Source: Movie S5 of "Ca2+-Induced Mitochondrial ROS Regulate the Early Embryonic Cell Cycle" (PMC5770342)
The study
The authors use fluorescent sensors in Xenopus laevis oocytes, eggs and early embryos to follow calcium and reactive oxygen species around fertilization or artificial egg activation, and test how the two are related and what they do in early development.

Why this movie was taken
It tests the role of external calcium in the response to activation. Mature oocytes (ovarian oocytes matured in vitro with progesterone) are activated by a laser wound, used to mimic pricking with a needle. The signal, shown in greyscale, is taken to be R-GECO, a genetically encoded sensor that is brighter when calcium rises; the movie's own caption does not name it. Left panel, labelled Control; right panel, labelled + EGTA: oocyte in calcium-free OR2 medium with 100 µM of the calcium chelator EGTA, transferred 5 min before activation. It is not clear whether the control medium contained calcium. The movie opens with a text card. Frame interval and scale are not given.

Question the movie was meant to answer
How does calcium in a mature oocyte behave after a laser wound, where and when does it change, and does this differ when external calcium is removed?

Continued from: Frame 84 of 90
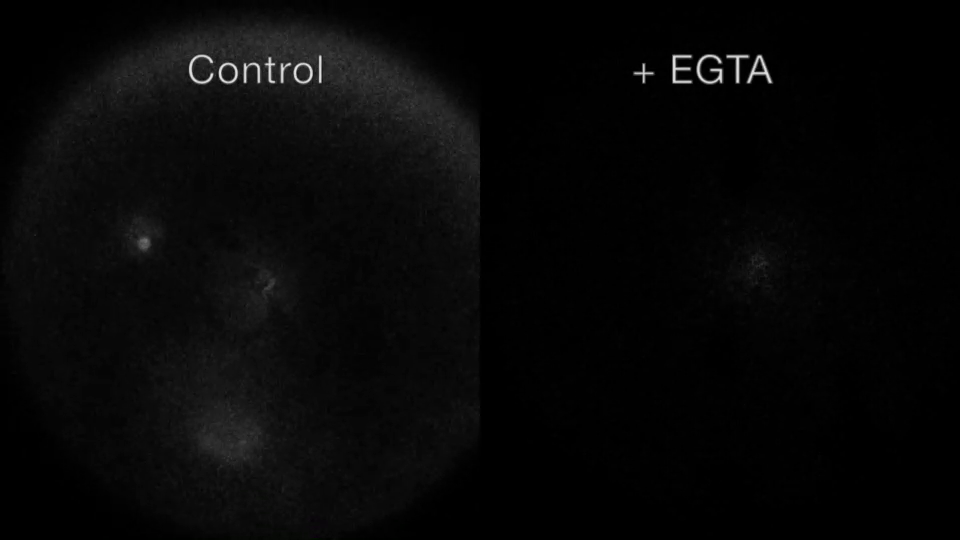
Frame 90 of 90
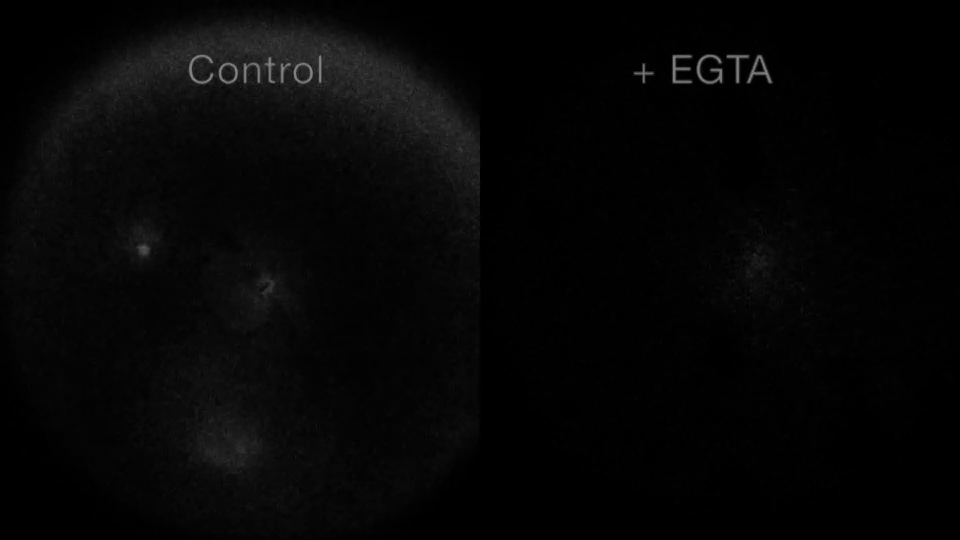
The control oocyte's cortex is still shifting, but no longer simply closing on the wound. Both spots move the same way by similar small distances while the wound barely moves, so the nearer spot hardly gains and the farther one drifts a little away. Contraction toward the wound has probably ended or begun to relax, or the cortex is sliding as a sheet. The wound keeps a dark slit with a brighter edge, so complete closure is not shown.

Only the labels are fading, so the continuing loss of signal across most of the control's face is real dimming of the presumed R-GECO. One arc of the rim stays bright while the spots, the centre and the opposite rim fade. Bleaching alone would not spare one side; calcium may remain higher there, or contraction may have exposed paler cortex.

The EGTA-treated oocyte ends with a faint haze centred on its wound, wider than the first patch and still above rest, and has shown no wave in the visible cortex. Overall, calcium rises locally in both oocytes, but only the control relays it; with EGTA it merely seeps outward and declines. External calcium therefore seems needed for the relay, probably through entry at the wound, although partial store loss and the single pair of oocytes limit that conclusion.

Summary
A mature Xenopus oocyte keeps calcium low until a trigger makes its endoplasmic reticulum release it. Known from other eggs, IP3 receptors relay that release from store to store, and pumps later clear the calcium. No time scale is given, so frames serve as times, and each recorded image is shown about twice. Through frame 31 there is only a title card. At frame 44 both oocytes are quiet. By frame 45 both raise calcium around the laser wound. The control then sends a sharp, nearly circular front outward by an almost equal step at each new image, unlike simple diffusion. It covers almost all the visible cortex by frame 57. Calcium then falls over most of the face, though one arc of the rim hardly dims. Two cortical landmarks shift toward the wound in two bouts, before frame 67 and again from about frame 74, suggesting cortical contraction. The control wound first becomes jagged, then narrows to a slit by frame 90. The EGTA-treated oocyte keeps a small local rise whose core shrinks and dims while a faint halo creeps to about twice the first patch's radius and then nearly stops. It never sends out a front.

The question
Partly. Calcium rises at the wound in both oocytes (frame 45). In the control it spreads across the visible cortex (frames 49–57), then declines (frames 63–90). In calcium-free medium with EGTA it stays near the wound, seeping out slowly as it fades, so the propagating wave is lost while a local rise remains. The contrast is clear at frame 51. Why it is lost is not shown: entry through the wound probably helps start the relay, but store loss during the 5 min beforehand, a weaker wound or poor resealing could contribute. The movie shows one oocyte per condition, uncertain control medium, unknown display scaling between panels and only part of the EGTA-treated cell.

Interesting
First, the EGTA-treated oocyte still raises calcium locally, with a slow, graded halo. Laser-damaged stores could supply it without reaching the threshold for relay. An oocyte overexpressing an IP3 phosphatase, in another movie of this study, behaves much the same, so a local rise does not seem to need IP3 relay. The rise is clear; its source is a guess. Emptying stores, or uncaging IP3 in EGTA, would separate failed triggering from failed release.

Second, the control's landmarks move after the wave, the nearer one ending about a quarter closer to the wound, along a path that does not point straight at it. Both pause and resume together, and a bright spot in another control oocyte of the study also approaches its wound in two steps. This suggests cortex-wide contraction rather than wound closure alone. I am fairly sure of the movement, less of its cause. Tracking many cortical markers with labelled actin, with and without myosin inhibition, would test it.

Third, the control's signal ends brightest along one side of the rim, which hardly dims while the centre and the opposite rim lose most of their signal. This is not the order in which the wave arrived, and bleaching alone would not spare one side. Calcium may last longer there, or contraction may bring paler cortex into view. I have low confidence in choosing between them. A calcium-insensitive dye imaged in the same oocyte, or albino oocytes, would help.

